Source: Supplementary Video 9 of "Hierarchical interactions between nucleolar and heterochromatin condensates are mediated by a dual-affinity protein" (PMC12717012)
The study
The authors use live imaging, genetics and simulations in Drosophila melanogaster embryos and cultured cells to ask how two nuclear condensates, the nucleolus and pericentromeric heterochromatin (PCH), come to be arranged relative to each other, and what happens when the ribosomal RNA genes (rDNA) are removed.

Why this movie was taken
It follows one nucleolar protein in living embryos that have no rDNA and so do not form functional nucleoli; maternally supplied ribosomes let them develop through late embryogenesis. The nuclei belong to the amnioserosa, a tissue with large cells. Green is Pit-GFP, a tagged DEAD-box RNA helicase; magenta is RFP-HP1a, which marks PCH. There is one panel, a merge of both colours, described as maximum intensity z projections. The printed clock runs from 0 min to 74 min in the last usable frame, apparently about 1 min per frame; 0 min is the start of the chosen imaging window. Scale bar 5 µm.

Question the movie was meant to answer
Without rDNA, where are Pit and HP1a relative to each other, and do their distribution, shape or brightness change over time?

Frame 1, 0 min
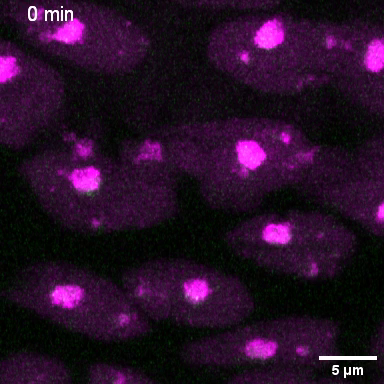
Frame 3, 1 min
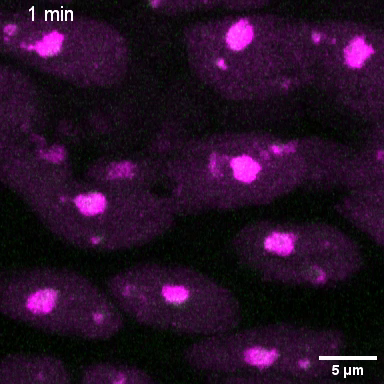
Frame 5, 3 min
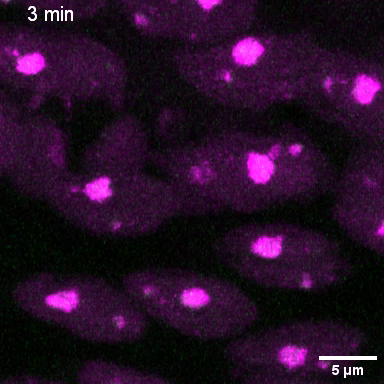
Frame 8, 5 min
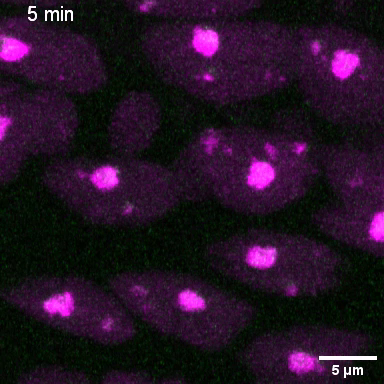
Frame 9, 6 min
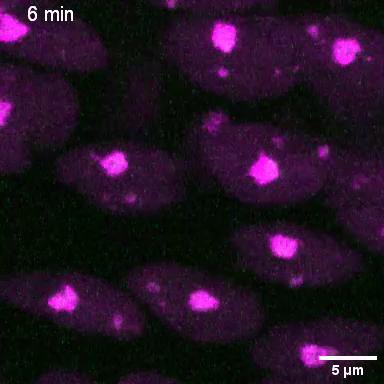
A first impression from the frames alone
The separate Pit focus may be the same locus as an early small HP1a focus, whose composition switches from HP1a-weighted to Pit-weighted. Seen: at 0 min these nuclei already have a small HP1a focus on the side of PCH where the Pit focus sits later, for example toward one end in the lower-middle nucleus. It carries both signals at 17-33 min and is Pit-weighted with little HP1a after 48 min. Inference: a fixed genomic site repeats in miniature what main PCH does, with Pit overtaking HP1a, and becomes distinct at 17-22 min, before the main core appears. It could be a minor heterochromatin cluster or a residual nucleolar-like RNA site.

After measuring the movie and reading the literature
Small heterochromatin spots become mostly Pit bodies
In three nuclei of one fly embryo without ribosomal RNA genes, a small heterochromatin spot away from the main mass could be followed as the helicase Pit built up at it, so that it ended as a mostly Pit body.

Nuclei without rDNA cannot build a nucleolus. The paper shows that Pit, a nucleolar helicase that binds HP1a, first mixes with the main heterochromatin and then separates into a core inside it. The question here was whether a second, small Pit focus began as a small HP1a focus.

Limits first. The movie is one embryo, projected, compressed and partly saturated. The DNA at the spot, its depth and any need for HP1a could not be tested, and no other movie shows Pit.

Within those limits the switch is there in 3 of 3 nuclei followed. I tracked each focus through every unique frame from 9 to 40; it moved about 0.4-0.5 µm per frame, with a competing focus nearby in only 5 of 81 measurements. Pit rose from 14-18 to 59-108 units in all three. HP1a fell from 67 to 3.5, 57 to 18 and 78 to 40. Against bleaching of the nucleoplasm and of the main ring, that loss is clear in one nucleus, modest in the second and not shown in the third. Video coding may exaggerate it, because red is distorted under bright green. Bleed-through cannot give the late Pit signal, though early Pit is barely above it.

Several measurements narrow the first reading. Most small HP1a spots in these nuclei stay Pit-poor, so this is a feature of particular spots. The side focus led the main core in 2 of 3 nuclei, by about 15 and 10 min; in the third the fit failed and its threshold onset came later. In one nucleus Pit-rich and HP1a-rich halves lay side by side, and in that nucleus the focus overlapped the main mass late, so its last frames are less secure.

My preferred account, at about 50%, is a minor heterochromatin cluster repeating the paper's mixing and separation. The main rival, about 30%, is a specific gene or RNA body beside minor heterochromatin; Video 7 keeps it alive, since small Fib spots there also lie near HP1a spots, although large Fib spheres do so too.

The paper partly contains this. Fig. 4b and 4c show the side spot, with both proteins in a single slice at 20 min, unlabelled. The text read describes only the main core, and the plots use one Pit body per nucleus. The preprint's Pit section says the same. I rate it a new case of a known kind: seen in three nuclei, cause untested.

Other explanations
1) A specific gene or RNA body (snoRNA or other locus, Cajal-like) beside minor heterochromatin: ~30%. For: only some HP1a spots gain Pit; side-by-side halves in C; Video 7 small Fib spots also sit near HP1a spots. Against: weak Pit on the focus from early on; no locus marker. The histone locus body was stained only with Fib at ~cycle 15, so it is not excluded.
2) Different bodies swapping: ~10%. For: maximum projection; extra late Pit specks without a visible HP1a precursor (A, frames 81-90); larger peak offsets in A late. Against: small steps, a rival focus in only 5 of 81 measurements.
3) The Fib neocondensate gaining Pit: ~7%. For: both are detached from PCH. Against: the paper says Fib and Pit assemblies do not associate; main Fib bodies are larger spheres. Not imaged together in any movie.
4) Bleaching, bleed-through or video coding only: ~3% for the whole finding, but they may explain much of the HP1a loss. Red is distorted under bright green (dark checkered marks at Fib spheres in Video 7), and early main PCH is saturated. Against as full cause: Pit rises 4-6 fold and bleed-through controls stay at 0.08-0.18.

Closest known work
Nearest: PMC12717012 (source, opened). Same embryos and proteins; Pit mixes with HP1a and then demixes inside main PCH, and the side spot is visible but unlabelled in Fig. 4b,c. Left as new: tracking a second, minor HP1a spot through the same change (3 nuclei). PMC10571612 (preprint, opened; Pit section read): same account, no side focus; cites Falahati & Wieschaus 2017 for apical Pit in cycle 14 -rDNA nuclei (that paper not found or opened). PMC12187998 (opened by keyword, Non3): states HP1 also lies at telomeres, chromosome 4 and arm sites, possible minor foci; no Pit. PMC11734925 (abstract opening only): satellite-cluster proteome.

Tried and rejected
First tracker timed out with no output; the second lagged and lost foci, traces discarded for anchored measurement. A check stopped on a fit error after nucleus A, so peak offsets exist for A only; rerun without offsets in a check. Timing fit failed in B. Bleaching, bleed-through and swapping rejected as full explanations. Not upheld: that the side focus always precedes the core (2 of 3), that little HP1a remains (1 of 3), and that small HP1a spots in general gain Pit (most do not).

